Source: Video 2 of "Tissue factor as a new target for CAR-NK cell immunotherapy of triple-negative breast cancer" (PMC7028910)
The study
The author engineers a human natural killer cell line (NK92MI, also expressing the Fc receptor CD16) to carry a chimeric antigen receptor (CAR) directed at tissue factor, a surface protein on triple-negative breast cancer cells, and tests these cells against such cancer cells in culture and in mice.

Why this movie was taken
It is a control co-culture, with NK cells transduced with a GFP-only lentivirus and carrying no CAR (NK-GFP). Cancer cells were seeded at 1000 per well in a 96-well plate and left overnight, then NK cells were added at 10:1. The target is probably human MDA-MB-231; this is inferred from the order of the videos (mouse 4T1 is the other line used) and is not labelled. Single panel, IncuCyte live imaging: grey is transmitted light, green is GFP, which the NK-GFP cells express; the cancer cells are not described as labelled in this assay. One image every 2 h; printed clock from day 0, 0:00 to day 3, 4:00. Field 1.70 x 1.27 mm; scale bar 300 µm.

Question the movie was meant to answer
What happens to the cancer cells and the green NK cells, in number, shape and position, over about three days together?

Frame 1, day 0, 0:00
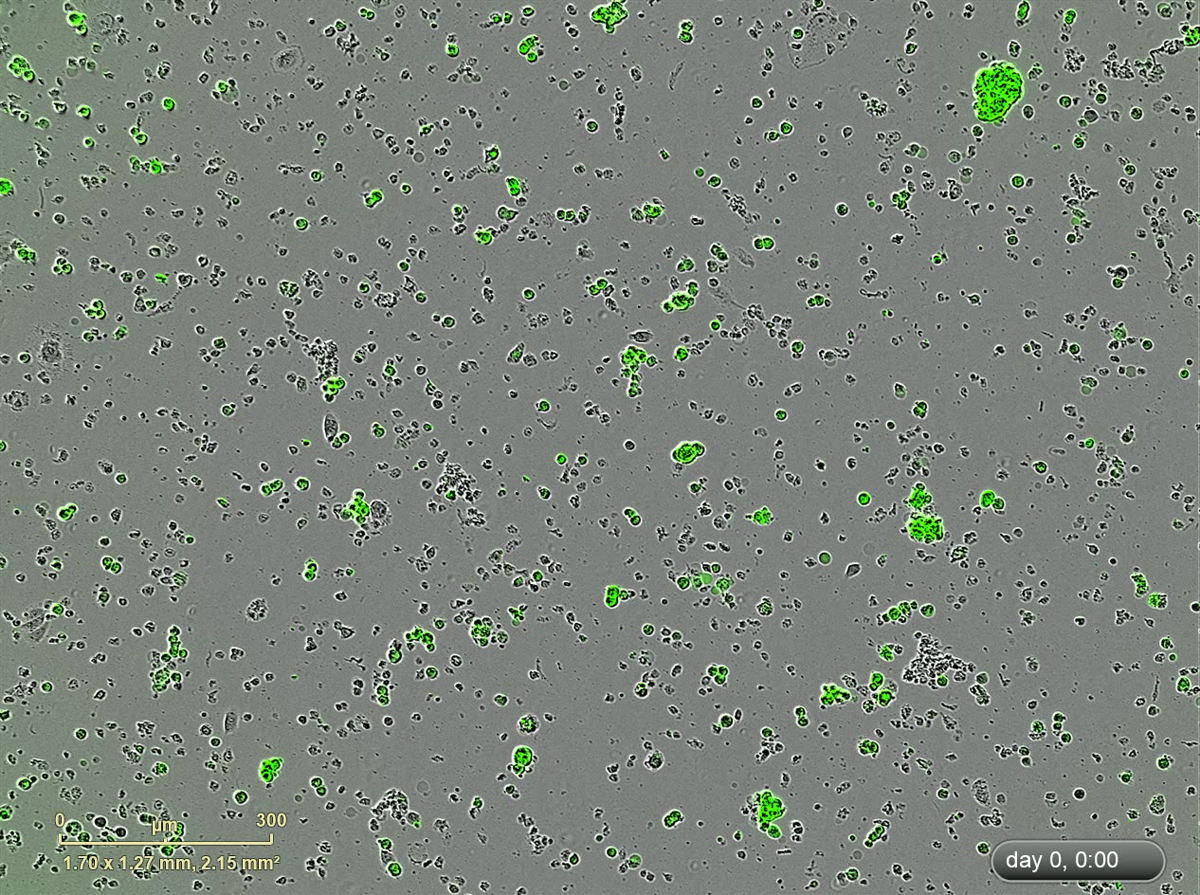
Two human cell populations are meeting here: adherent breast cancer cells, probably MDA-MB-231, and suspension NK92MI-derived killers that make their own IL-2 and so can survive and divide without added cytokine. NK cells normally crawl over a target and weigh activating against inhibitory signals; if activation wins, they release perforin and granzymes across an immune synapse. These cells carry GFP but no CAR, and CD16 needs antibody to recognise a target, so the co-culture tests how far natural recognition alone restrains the cancer cells.

At the start, the NK cells are mostly round and scattered singly or in small groups, with a few compact GFP-bright clusters, the largest about 70 by 85 µm. NK-92 lines typically grow in such aggregates, so clustering need not mean target engagement. The cancer cells are sparse: the seeding predicts roughly 70 per field, but I can recognise only a scattering of flattened or spindle-shaped cells. Some already touch GFP-positive cells, though contact alone does not show killing. Many small, shrunken or granular bodies lack clear GFP; they are probably a mix of dead cells, debris and dim or untransduced NK cells, so GFP may undercount the NK population.

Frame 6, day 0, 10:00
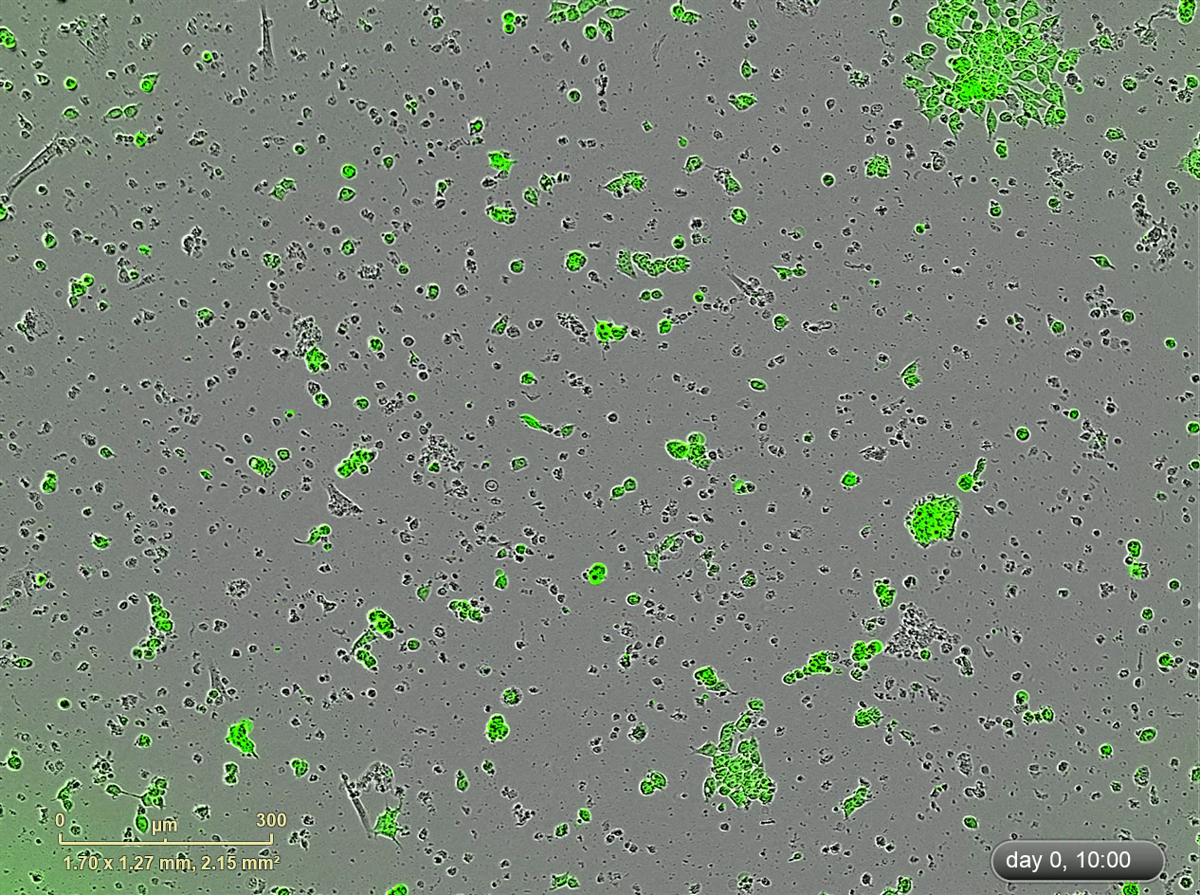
The GFP-positive cells are switching from rounded, clustered cells to adherent, crawling ones. The largest aggregate loosens by about 4 h, then opens steadily; by 10 h it is a sheet roughly 240 µm wide, its rim cells angular and pointed outward. A second aggregate low in the field begins to spread by about 6 h and is a flat patch by 8 h. A third absorbs a neighbouring clump by 4 h but stays compact, so timing varies between aggregates. Many single GFP-positive cells also become polarised.

Integrin attachment and actin-driven protrusion probably pull the balls apart. No cancer cell is clearly visible beneath the largest, so this may be settling onto plastic rather than target recognition. The flat cells emerge directly from balls that were already GFP-bright at the start, so they probably came in with the added cells, although NK-92 lines usually grow as loosely attached, round cells. The wider GFP area mostly reflects flattening: a ball that size could already hold a hundred or more cells, and NK-92 lines typically need a day or more to double.

Several unlabelled cancer cells are now long spindles, some near 100 µm, so they remain attached and spreading. I see no clear killing yet.

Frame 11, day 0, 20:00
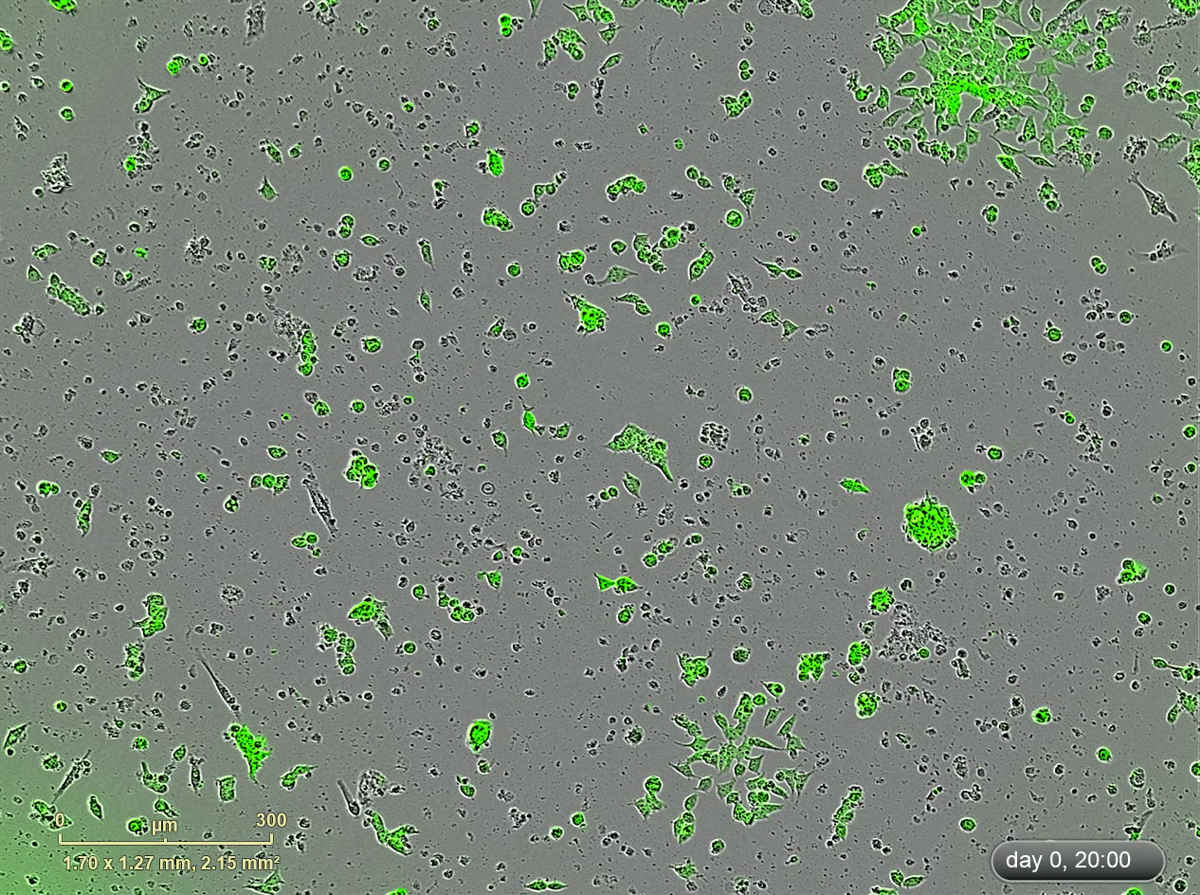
The GFP-positive population keeps shifting from aggregates to flat, motile cells. The largest sheet broadens from about 240 to 340 µm, its rim cells angular and separating while a dense core stays brightest. The second aggregate opens into a loose network of pointed cells, about 35 of them at 16:00, and a small central cluster flattens from about 14 h. The third stays compact, so its cells may hold each other more tightly than they hold the plastic. Most of the wider area still reflects spreading and dispersal; division may contribute but is not resolved.

Such flat, polygonal cells are unlike typical NK-92 cells. Cancer cells that acquired GFP are an unlikely source, since the balls were bright and multicellular from the first frame; adherent-growing NK cells, or another adherent cell carried in with the GFP stock, fit better.

Several unlabelled spindle cells remain, consistent with incomplete killing. One elongated, unlabelled cell, stretched at 12:00, becomes a rounded, blebbed body at 14:00 and is still rounded at 20:00. A second, near the third aggregate, has probably crumpled into a stationary granular clump by 16:00. Both suggest death, but two-hour sampling makes the tracking uncertain, and nothing shows an NK cell caused it.

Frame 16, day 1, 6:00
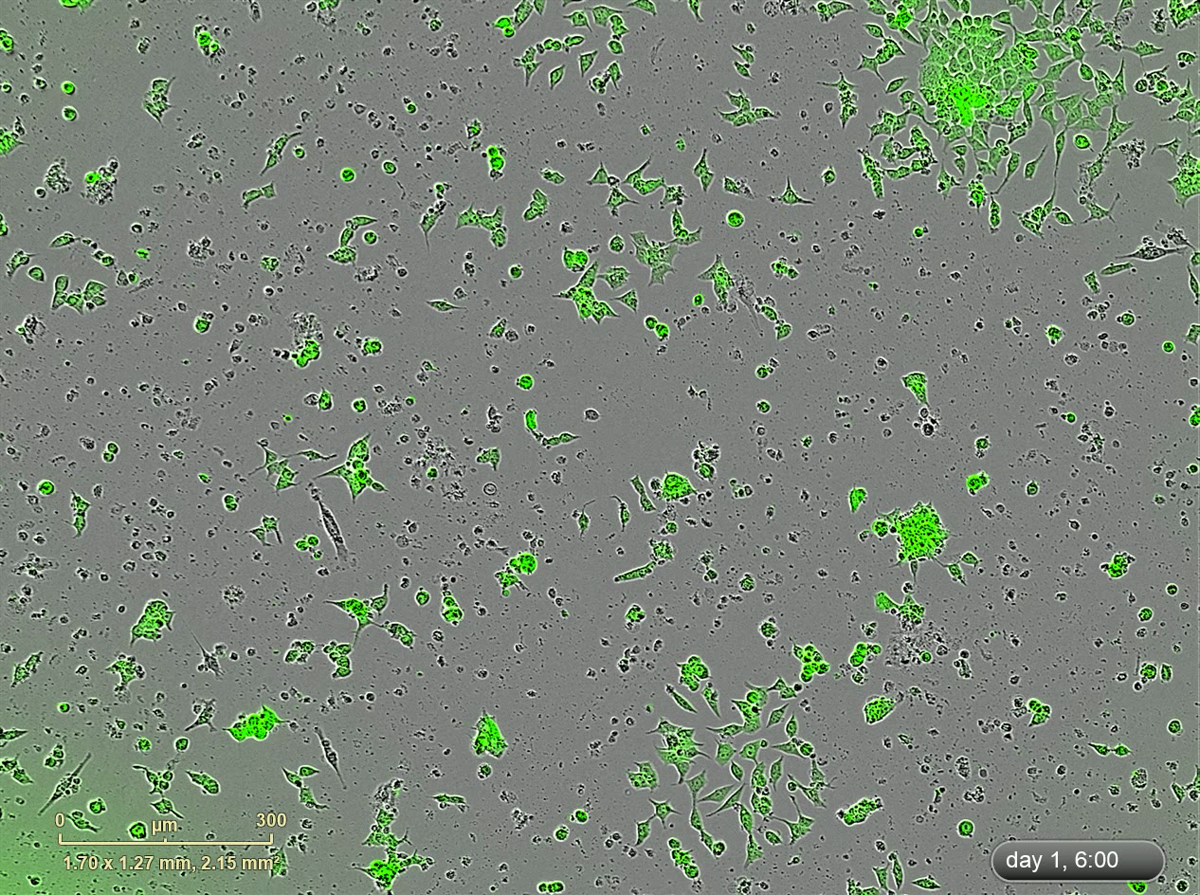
Spreading has now reached most of the GFP-positive clusters, and it proves reversible. The third aggregate, compact until about 22:00, starts to shed cells: a pair of pointed cells emerges at its lower edge by day 1, 0:00 and has crawled clear by 4:00, while a round clump buds out from its opposite side from 2:00, and by 6:00 its rim is irregular. The second aggregate's network widens from about 190 to 250 µm and its cells rise from about 35 (day 0, 16:00) to 50, so division or arriving cells now add to spreading. The largest sheet sends rim cells outward on long processes around a cobblestone-like interior. A small central cluster does the opposite: flat until 22:00, it contracts into a thicker, brighter clump, probably as cell-cell adhesion and actomyosin tension outweigh grip on the plastic.

This cohesive sheet is unlike typical NK-92 growth. Yet it alone seems to hold about as many cells as the roughly 70 targets expected per field, so the flat cells cannot easily be seeded targets.

Several unlabelled spindle cells persist. One remains stretched for ten hours close to round GFP-positive cells. In other work most NK conjugates with a sensitive target ended in lysis within a 16 h recording (PMC1828617), so recognition here is weak or delayed, although closeness does not prove a synapse formed.

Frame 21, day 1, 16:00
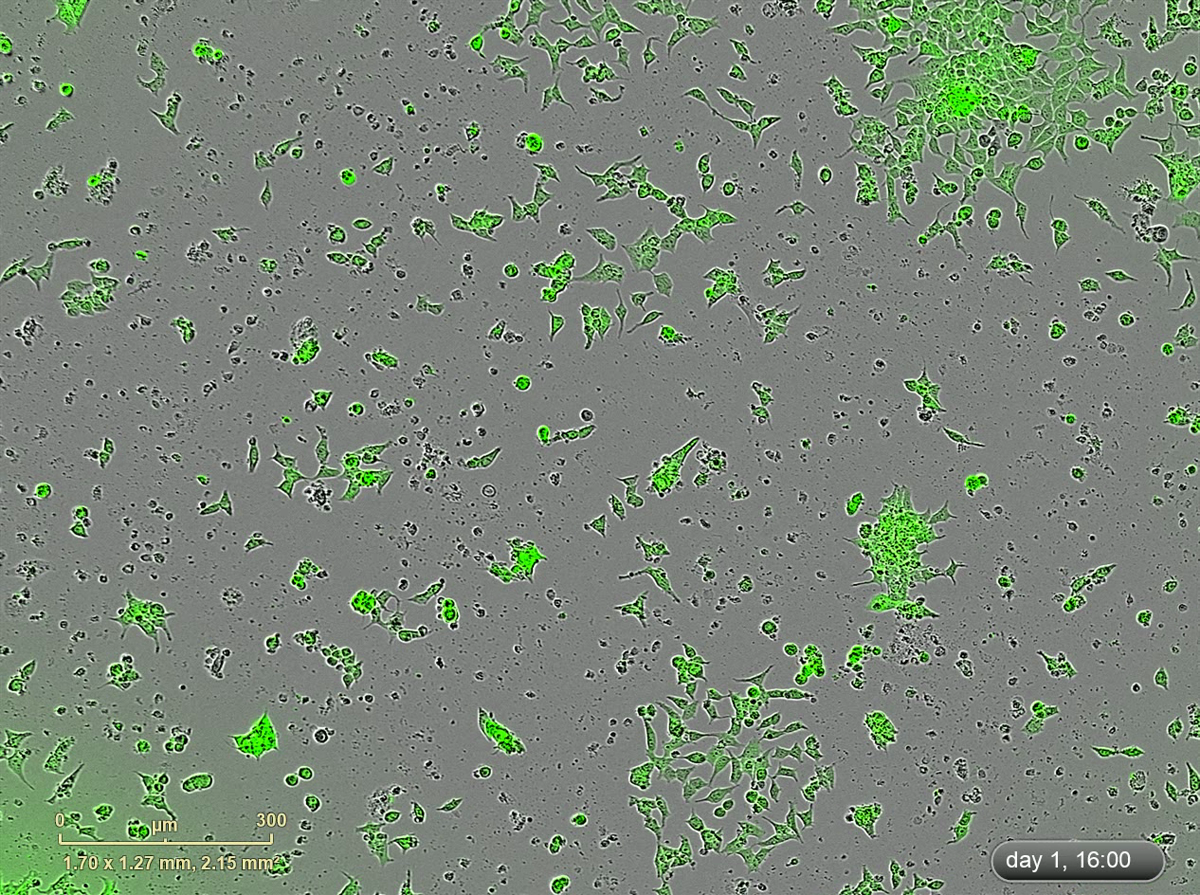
Unlabelled cancer cells are now being lost from the attached, stretched state, while the GFP-positive population keeps spreading. The roughly 110 µm spindle that had endured beside round GFP-positive cells reaches flat GFP-positive cells with its upper end by day 1, 12:00 and has round ones against its side at 14:00. At 16:00 it is gone, and a blebbed, granular body sits among the flat cells at its former upper end. Retraction and blebbing at a site of contact would fit delayed, perhaps granzyme-driven apoptosis, but spontaneous death or mitotic rounding could also occur within two hours. A smaller granular spindle, stretched at 12:00 and 14:00, likewise draws into a compact body at 16:00.

The third aggregate finally opens: it starts to broaden around 10:00, then flattens faster from 12:00, its body lengthening from about 75 to 160 µm with pointed rim cells, and by 14:00 its lower end meets the small cluster below. Its GFP looks dimmer as the same cells thin out, not necessarily from lost expression. That small cluster elongates, contracts and elongates again, so adhesion and contraction still compete. The largest sheet becomes a broader, more continuous layer; proliferation probably contributes, though I cannot resolve divisions.

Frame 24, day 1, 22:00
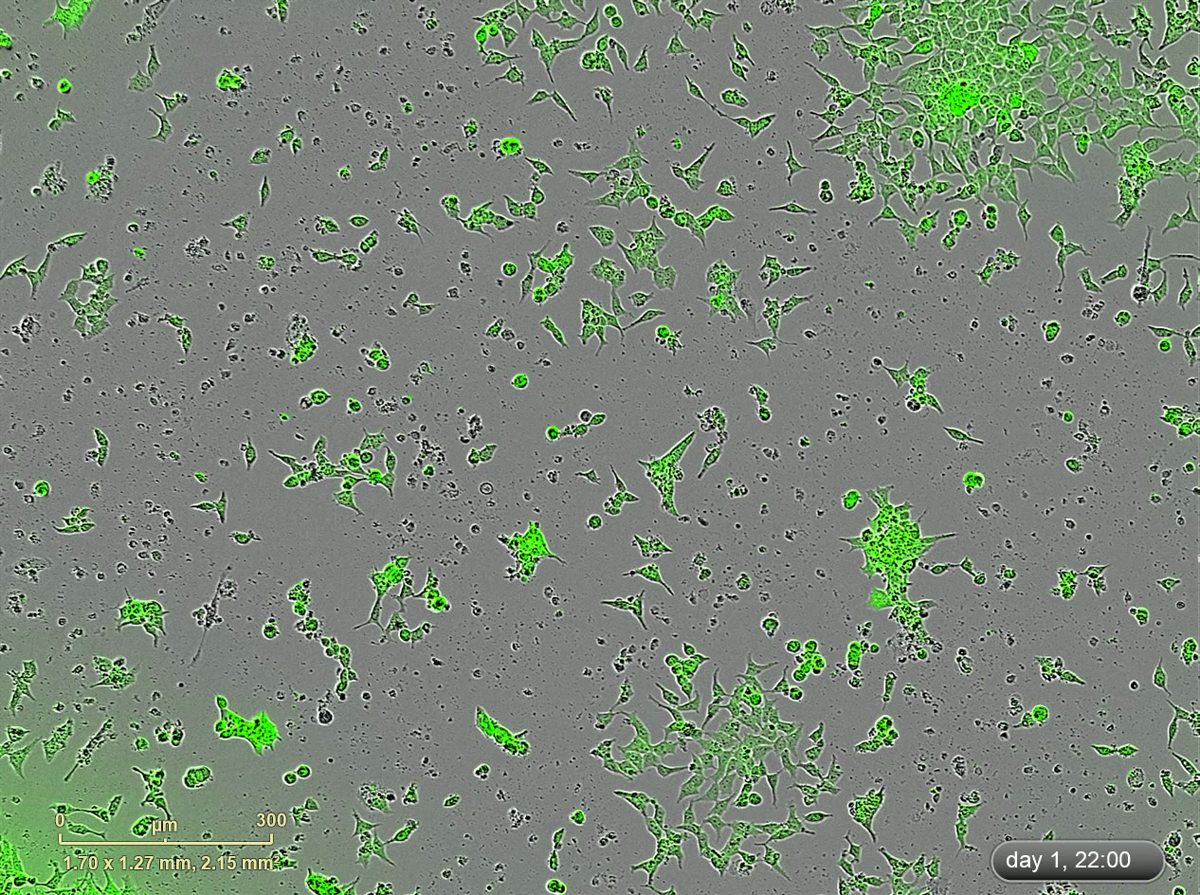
The GFP-positive cells are now reorganising in both directions: some clusters open while others pull together, so cell-cell cohesion and grip on the plastic remain in competition. A small ball, still round at 18:00, stretches out long processes by 20:00 and becomes an open triangle. The third aggregate stays joined to the cluster below it, and the bridge between them forms a neck under the bright body, as expected if actomyosin tension pulls two anchored groups together. A cluster beside the largest sheet shifts about 65 µm toward it and meets its edge. The lower network fills in toward a continuous layer and now holds about 85 cells against about 50 at day 1, 6:00; with its flat cells no smaller, division probably contributes along with arrivals.

The two unlabelled cells that contracted earlier part ways. The smaller granular one is still compact at 18:00, then re-extends by 20:00 into a spindle about 130 µm long, so rounding alone is not death. The large spindle's remnant does not re-spread: it is still a blebbed, shrinking body among flat GFP-positive cells at 20:00. Death therefore remains its likeliest fate, though whether an NK cell caused it is not shown.

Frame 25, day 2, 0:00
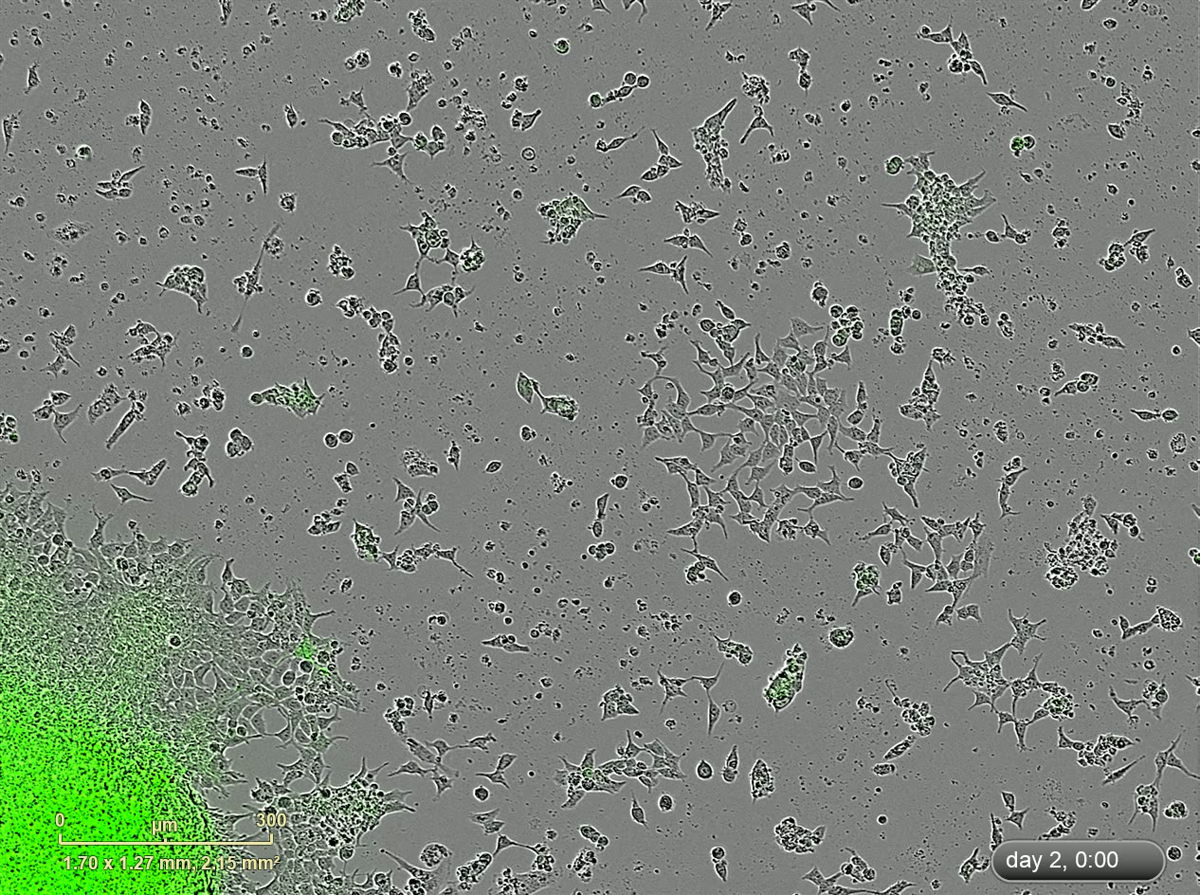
The culture itself changed little in these two hours; the imaged field moved by about 470 µm, bringing in a huge GFP-positive colony whose fringe was already at the corner and taking the largest sheet out of view. The colony spans at least 500 µm, so it cannot have formed in this interval. Its dense, blurred core is probably several cell layers thick, thinning outward to a cobblestone sheet with pointed rim cells, as if cells spread from a crowded centre. So many GFP-positive cells fit the added inoculum more easily than the sparse seeded targets, though which cell in that inoculum grows this way remains unproven.

The other clusters have not lost GFP: all drop more than tenfold together, so intensity appears rescaled to the bright core. From here on, dim GFP-positive cells can look unlabelled, and cancer cells can be recognised only by shape.

The third aggregate keeps its bright body and its bridge to the cluster below, and the lower network stays open. The granular spindle persists near its previous length, which weakens rapid shrivelling. I see no clear killing.

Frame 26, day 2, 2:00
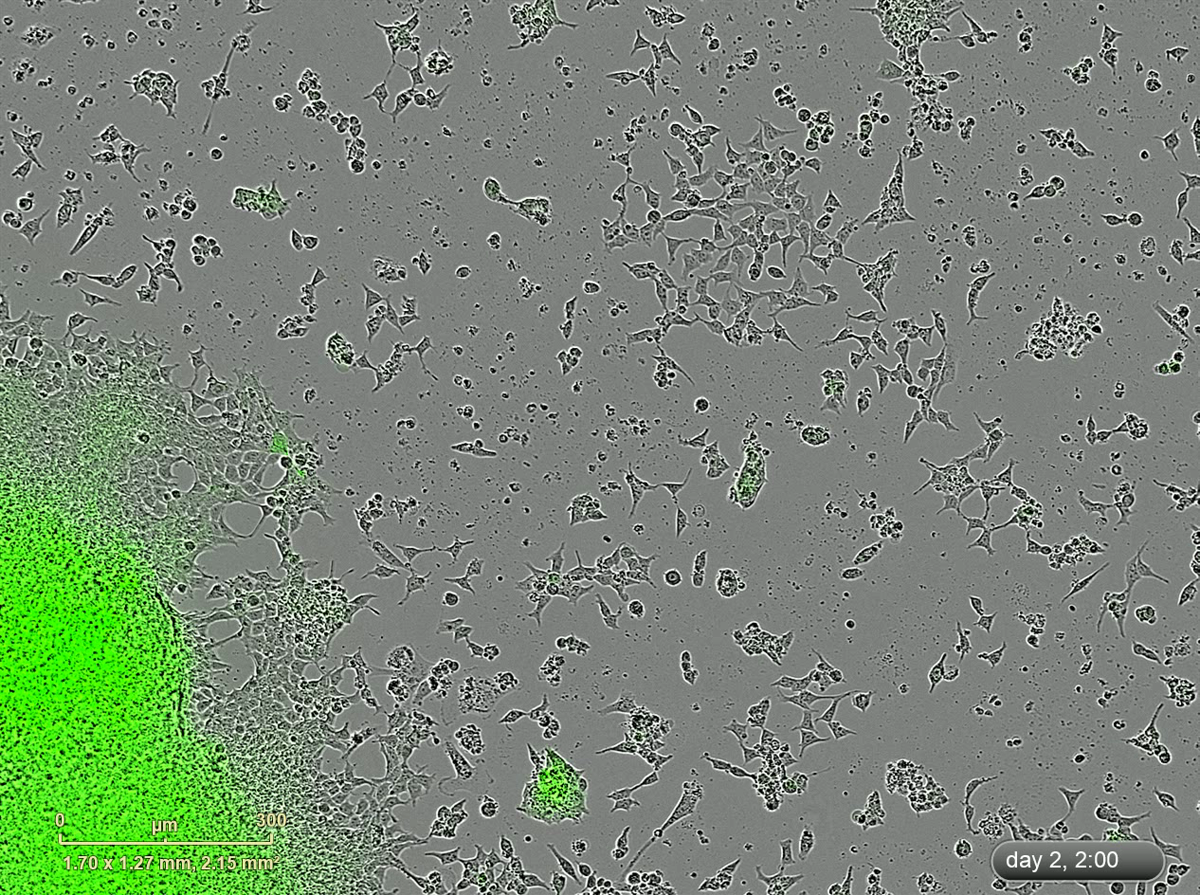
The GFP-positive sheet around the huge colony is probably under contractile tension, because gaps between its cells open faster than they fill. A narrow slit between cobblestone cells widens into a round hole, a neighbouring hole grows, and the cells around them stretch into smooth, concave arcs, as happens when actomyosin pulls on cells still anchored to each other and to the plastic. Migration outward could also thin the sheet, while cell loss at the gaps is possible but not seen.

The field has moved again, by about 280 µm, revealing more colony and another bright cluster; neither is growth. The colony and fringe now span at least 800 µm, and the steep core edge, matched against its neighbours, has not clearly advanced.

One small GFP-positive cluster, angular before, rounds up and loosens from an adjoining chain of spindles, so contraction continues there too. The third aggregate and the granular spindle persist nearly unchanged, and I see no contact-linked killing.

